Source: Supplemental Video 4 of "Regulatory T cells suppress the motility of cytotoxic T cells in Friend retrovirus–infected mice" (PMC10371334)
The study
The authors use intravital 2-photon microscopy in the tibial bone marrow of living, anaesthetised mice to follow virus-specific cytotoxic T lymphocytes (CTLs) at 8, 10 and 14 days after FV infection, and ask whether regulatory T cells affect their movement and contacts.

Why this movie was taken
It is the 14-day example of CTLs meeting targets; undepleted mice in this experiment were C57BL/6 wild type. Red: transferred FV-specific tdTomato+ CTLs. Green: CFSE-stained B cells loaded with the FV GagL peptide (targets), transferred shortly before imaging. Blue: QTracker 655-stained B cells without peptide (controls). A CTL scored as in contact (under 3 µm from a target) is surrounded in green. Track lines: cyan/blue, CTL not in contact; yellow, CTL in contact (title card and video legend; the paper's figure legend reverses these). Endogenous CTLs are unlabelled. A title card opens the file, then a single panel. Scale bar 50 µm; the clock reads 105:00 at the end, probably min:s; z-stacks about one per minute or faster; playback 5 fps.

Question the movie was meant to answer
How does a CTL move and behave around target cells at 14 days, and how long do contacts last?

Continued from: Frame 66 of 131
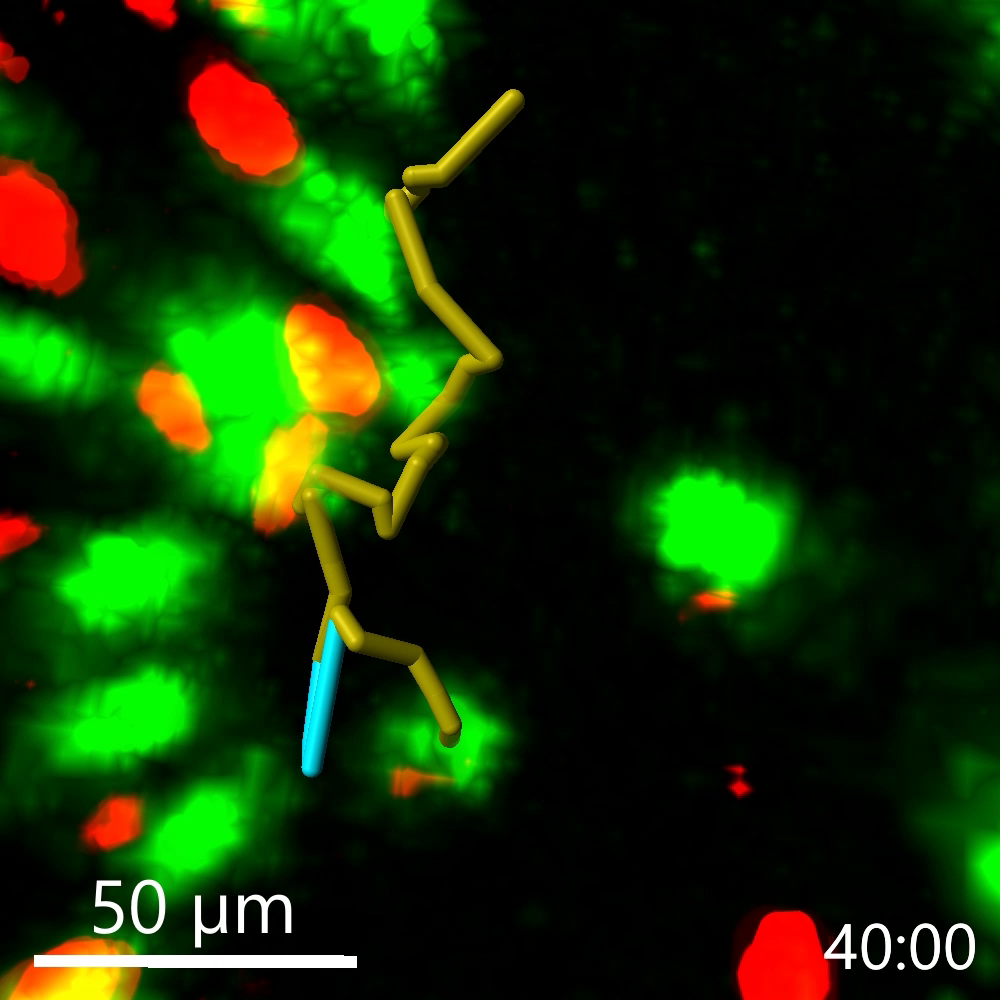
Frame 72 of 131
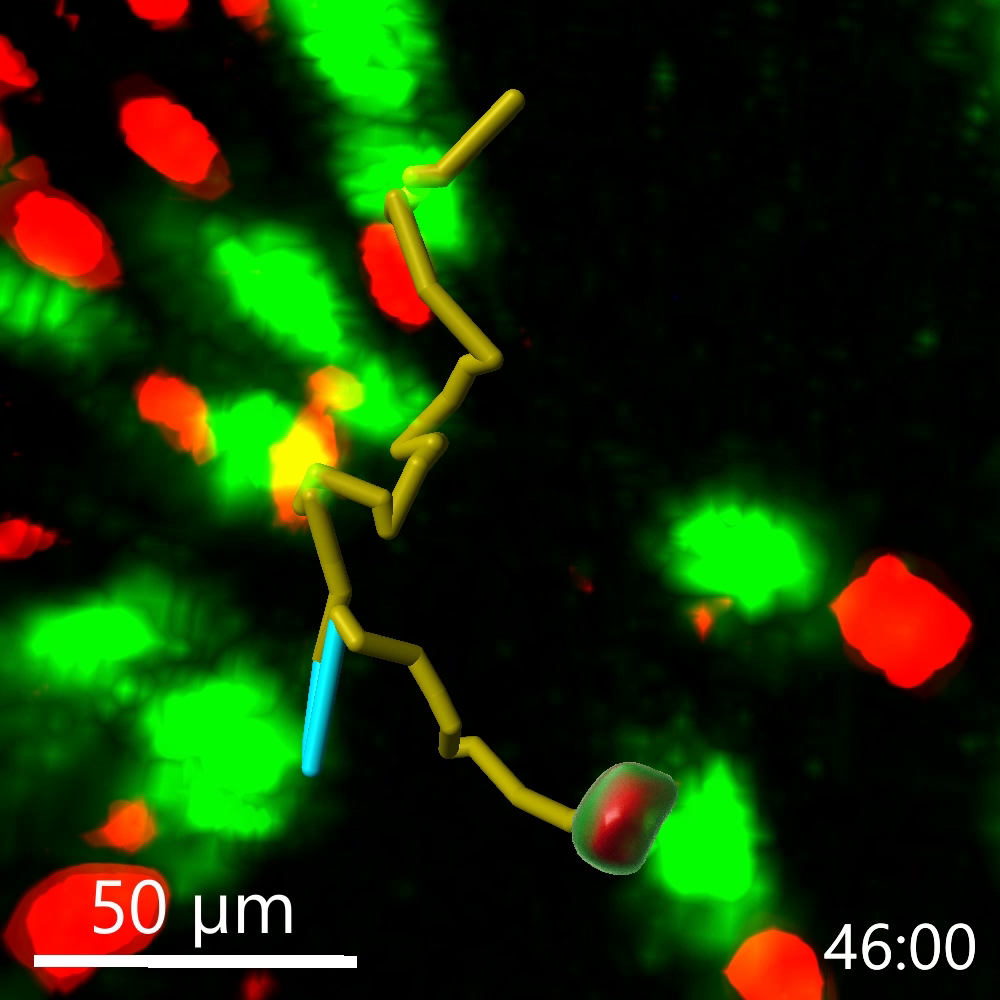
The tracked CTL and its target are still a moving pair, with the target apparently leading. The marker returns at 42:00 beside the re-brightened target. Joint recovery fits a return into the imaged depth and argues against damage. From 42:00 to 46:00 the CTL travels about 30 µm, slowly at first, then 8–10 µm/min, while the target stays just ahead. The isolated target shifts far less and the waisted body not at all, so tissue drift does not explain this. In lymph nodes, antigen-presenting B cells can tow attached helper T cells; something similar is probable here, though active pursuit is possible. About 40 minutes after first lasting contact, the target remains mobile and intact-looking, suggesting engagement without prompt killing.

Another CTL leaves the main cluster, moves about 15 µm by 43:00 and slows beside a different target, so partner exchange continues. A large CTL enters and approaches the isolated target. A QTracker body appears only at 43:00, too briefly to serve as a control.

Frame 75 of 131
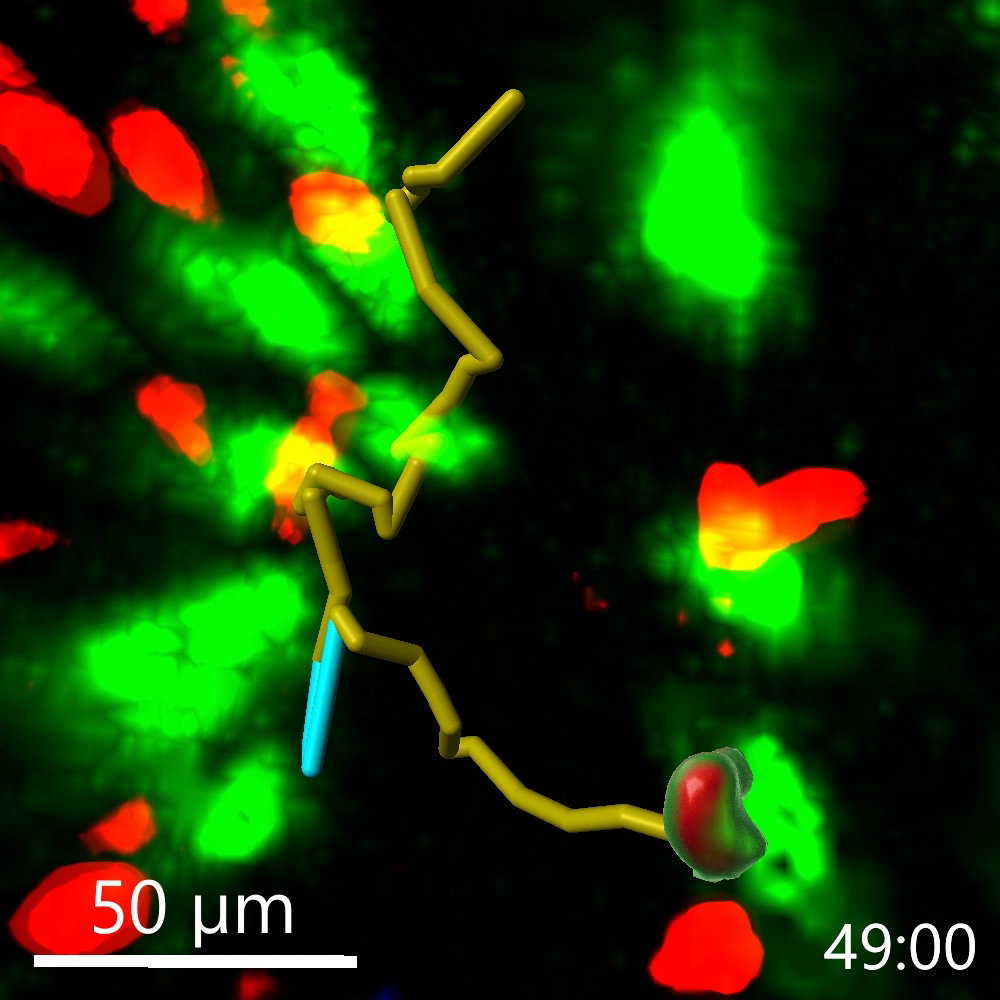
The tracked CTL tightens its hold on the moving target: its rounded body becomes concave and cups the CFSE-labelled cell, as a T cell does when actin spreads its contact face, though a synapse is not proven. The pair still moves, about 14 µm in three minutes (roughly 5 µm/min, slower than before). By 49:00 the target looks patchy and hollow. Damage is possible, but a ring-like CFSE body also appears without an attached CTL at 47:00, so depth or clipping could produce this look. I'd no longer call the target intact-looking.

A second CTL moves about 11 µm to sit beside the pair, so the target may be shared. The large CTL hops roughly 24 µm onto the isolated target between 47:00 and 48:00, then spreads into two arms, one still overlapping it; this may be two cells. Another CTL leaves its site to overlap cluster targets, while the waisted body stays put. A bright target also arrives, so far unattended.

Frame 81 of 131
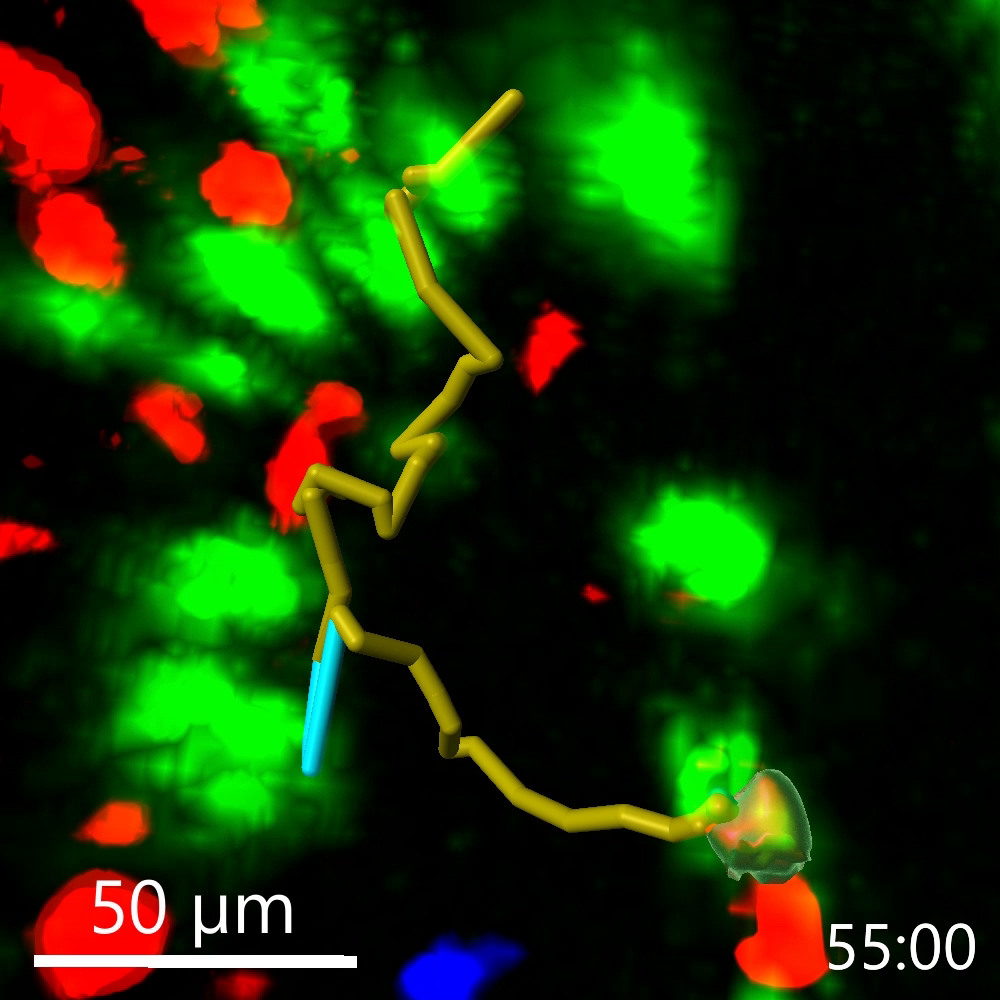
The tracked CTL now comes close to arrest on its target. It holds almost still from 49:00 to 51:00, then ends only about 9 µm away after six minutes, far slower than during the towing phase. This fits a more stable synapse, though neither calcium nor synapse markers are visible. From 52:00 the partners rearrange: the target ends up on the CTL's other side, while the CTL looks broken up and mixed with CFSE signal, with a separate tdTomato+ patch beyond the target at 53:00. The second CTL now touches the scored cell, and at 54:00 the contact outline includes part of it, so which cell the marker follows is briefly uncertain. The target is patchy and ring-like again by 54:00–55:00; membrane exchange or damage is possible, but overlap in depth or partial loss from the stack is likelier.

By contrast, the large CTL leaves the isolated target by 51:00, now as one elongated cell, so one cell with two arms is likelier than two. It reaches another target at 52:00 and leaves by 55:00. That target fades, but the CTL shrinks too, suggesting a depth change rather than a kill. The isolated target remains bright. A QTracker control enters with no CTL attached and comes too near to none of them to test antigen dependence.

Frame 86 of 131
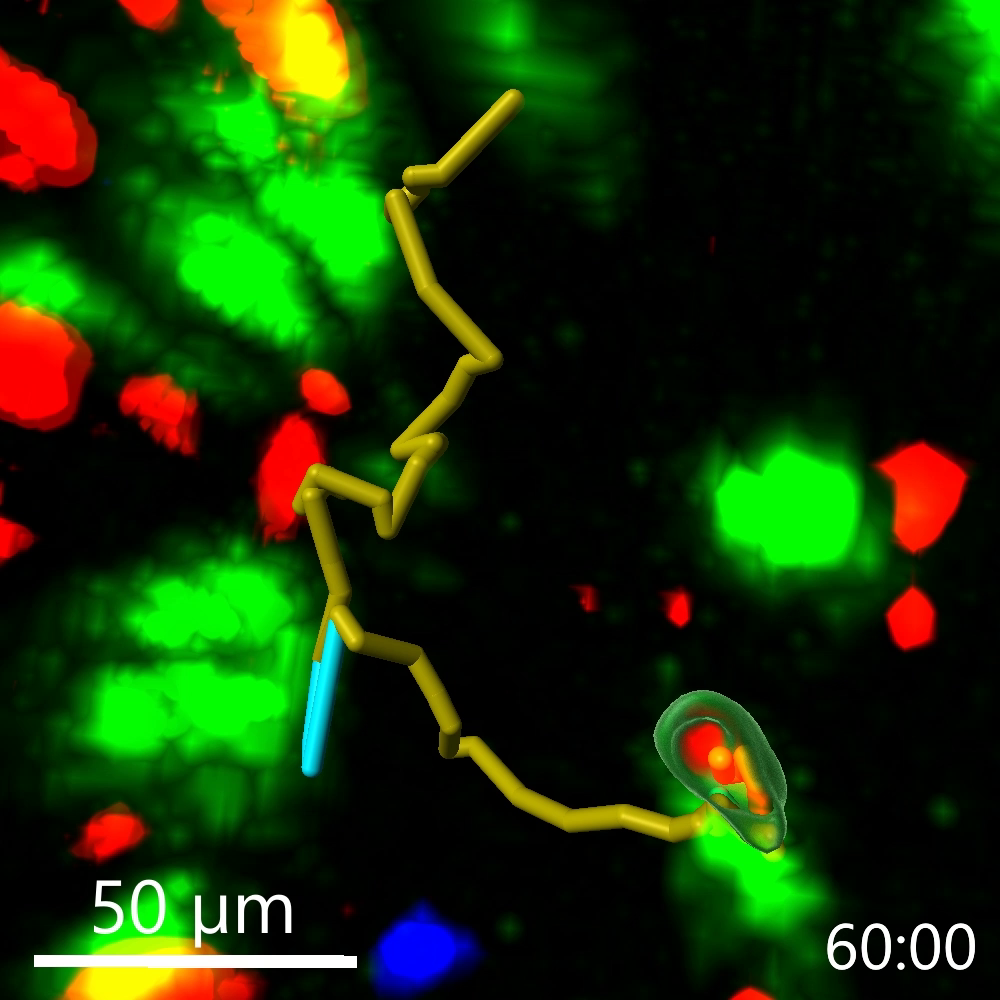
The tracked CTL stays parked on its target and changes grip rather than letting go. The pair rearranges by 56:00, with the target passing to the CTL's opposite side. From 57:00 the CTL shifts only a few micrometres, rounded with a narrow end toward the target, as expected of an arrested cell held by LFA-1 adhesion. Scored contact now spans about 54 minutes with gaps in marking. The CTL regained a smooth outline and the target a brighter, fuller signal, so their broken, hollow look was probably overlap or lost depth, not damage. No lysis is visible.

The second CTL leaves by 58:00, so sharing was temporary. Another CTL travels about 15 µm per minute, meets the isolated target at 59:00 and slightly parts from it by 60:00. A large target fades without an attached CTL, so fading alone cannot mean killing.

A QTracker control also hardly moves, unattended, so target stillness need not reflect CTL grip. Large tdTomato+ bodies overlap CFSE; depth overlap or dye uptake could explain this.

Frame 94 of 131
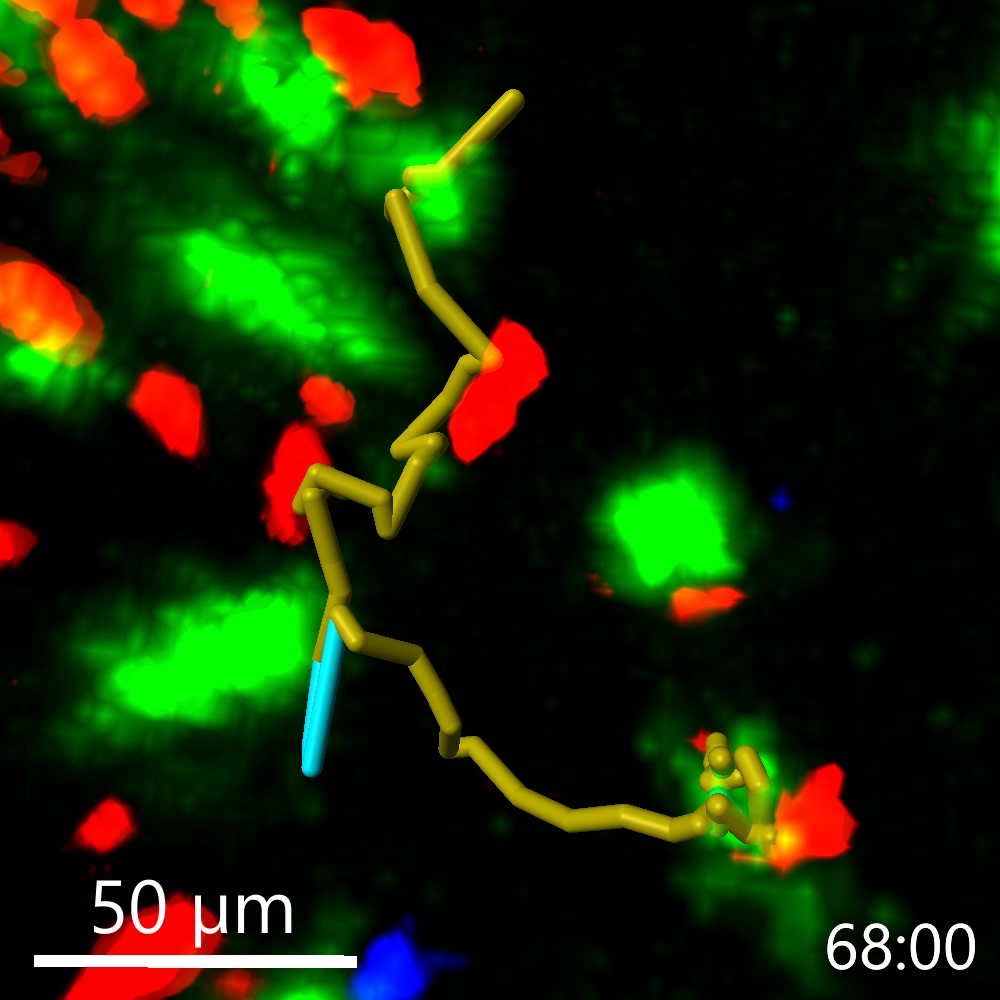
The tracked CTL stays anchored to its target, but the contact becomes hard to read. Its track knots within about 10 µm from 60:00 to 67:00, as expected of an adhesion-held CTL, and scored contact now spans about 61 minutes with gaps (63:00, 68:00). Its tdTomato+ body shrinks to a sliver while the target dims and becomes patchy. Target damage is possible, but the same joint fading at 39:00 reversed, so leaving the imaged depth is likelier.

A second, roughly CTL-sized tdTomato+ body is against the scored cell at 62:00, appears only in part until 67:00, and is large again by 68:00. It is probably another CTL joining the target, though it could be the tracked cell shifting with its label misassigned.

The isolated target loses its CTL by 61:00 and moves about 19 µm, still bright. This again shows serial contacts without visible lysis. The tdTomato+ sliver beside it at 67:00–68:00 lies where small specks have sat, nearly unmoving, since 0:00, so the target has probably moved up to old debris rather than met a new CTL. Another CTL, stretched to about 23 µm, enters away from bright targets, while the waisted body stays put. The QTracker control remains nearly still and unattended.

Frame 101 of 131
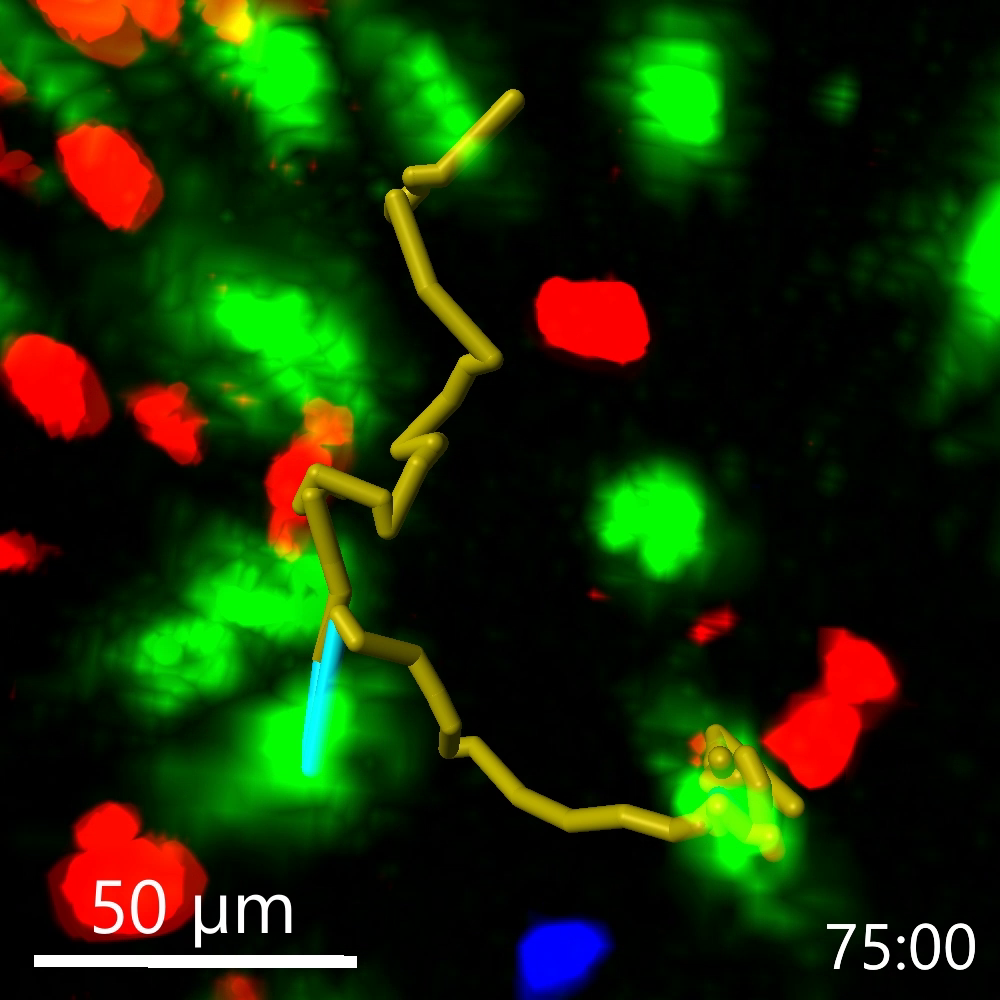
The marked contact now ends and a CTL parts from the target, though whether it is the original partner is unclear. Contact is scored through 72:00, about 66 minutes after it first became lasting, with gaps. The outline holds only the small sliver at 69:00, takes in part of the large CTL at 70:00 and encloses both at 71:00. At 72:00 the scored piece is cut straight off from a larger tdTomato+ mass outside it. At 73:00 the large CTL is clear of the target, no marker is drawn and the track is complete. By 75:00 this CTL is drawn out and waisted, about 15 µm from its 71:00 position. A sliver stays on the target, so the departing cell may be either the tracked CTL or the recruited one, with the original left partly out of depth. The target brightens again, so its dimming was probably not lysis.

Elsewhere, the stretched CTL crawls to the isolated target, touches it with a narrow tip around 72:00–73:00, then backs off, leaving it bright. A small target slips from beside one CTL to the motionless compact body by 71:00 and is gone by 73:00; depth change, killing or uptake could explain this. The QTracker control, previously almost still, moves about 25 µm, unattended, so it was not fixed in place.

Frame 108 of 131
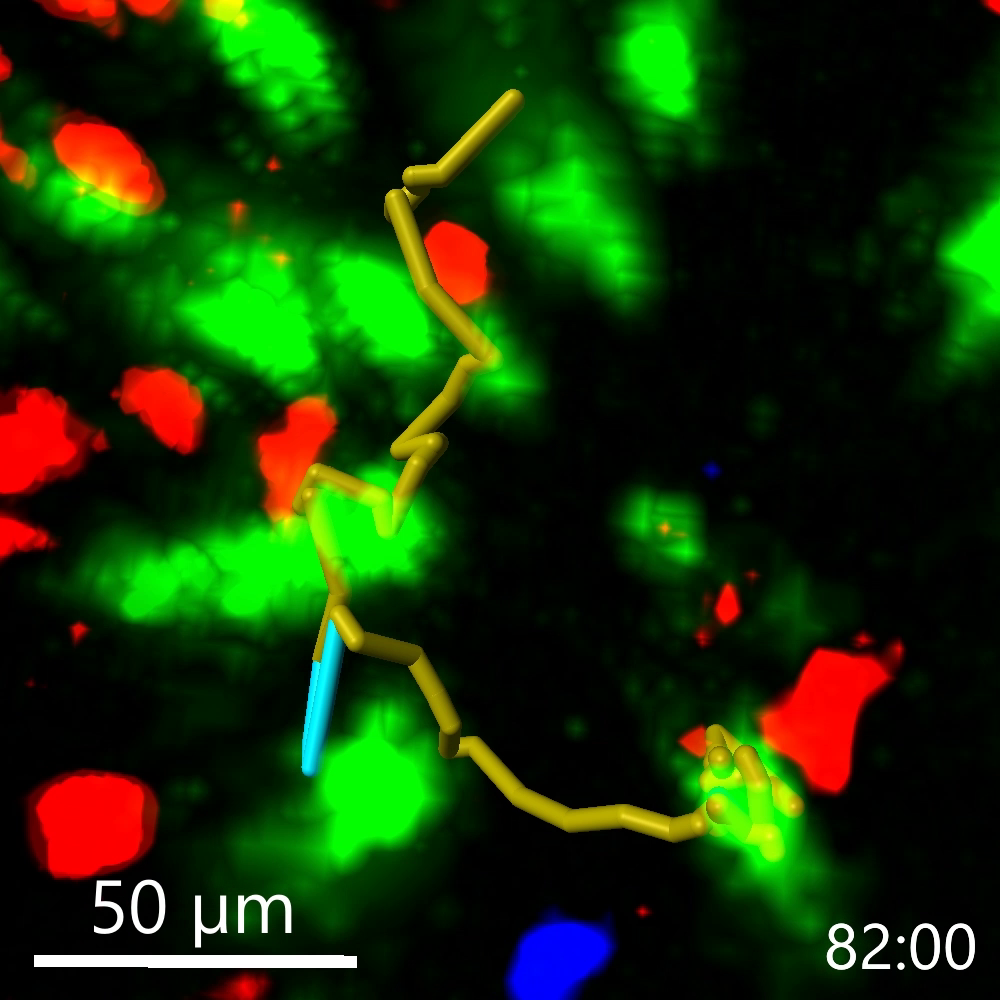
The original contact can no longer be followed: no contact is marked, and the track gains no new segment, so its knot is a record of the past rather than a cell still moving. A small tdTomato+ sliver remains on the patchy but undiminished target, where the tracked CTL was parked from 57:00. It stays within a micrometre or two from 75:00 to 82:00. It could be the edge of a CTL lying out of depth, or a fragment left behind, so continued engagement is not shown.

The large CTL moves off to the field edge by 77:00, but a similar CTL is back below the target by 79:00, touches it at 80:00 and slides along its flank. If it is the same cell, its return suggests local guidance or residual attraction; a newcomer is possible.

The isolated target now nearly disappears: its bright area falls about tenfold between 78:00 and 81:00, leaving a faint remnant at 82:00, six to ten minutes after its last visible touch and with no CTL-sized partner. The tracked target stays bright and the specks beside the isolated one stay visible, so the whole field has not shifted in depth. This is the best candidate so far for delayed death after serial contacts, though the target may have moved out of depth by itself. Its former visitor crawls about 23 µm to cluster targets, where a new target arrives and slides past the motionless waisted body. The QTracker control stays nearly still, unattended.

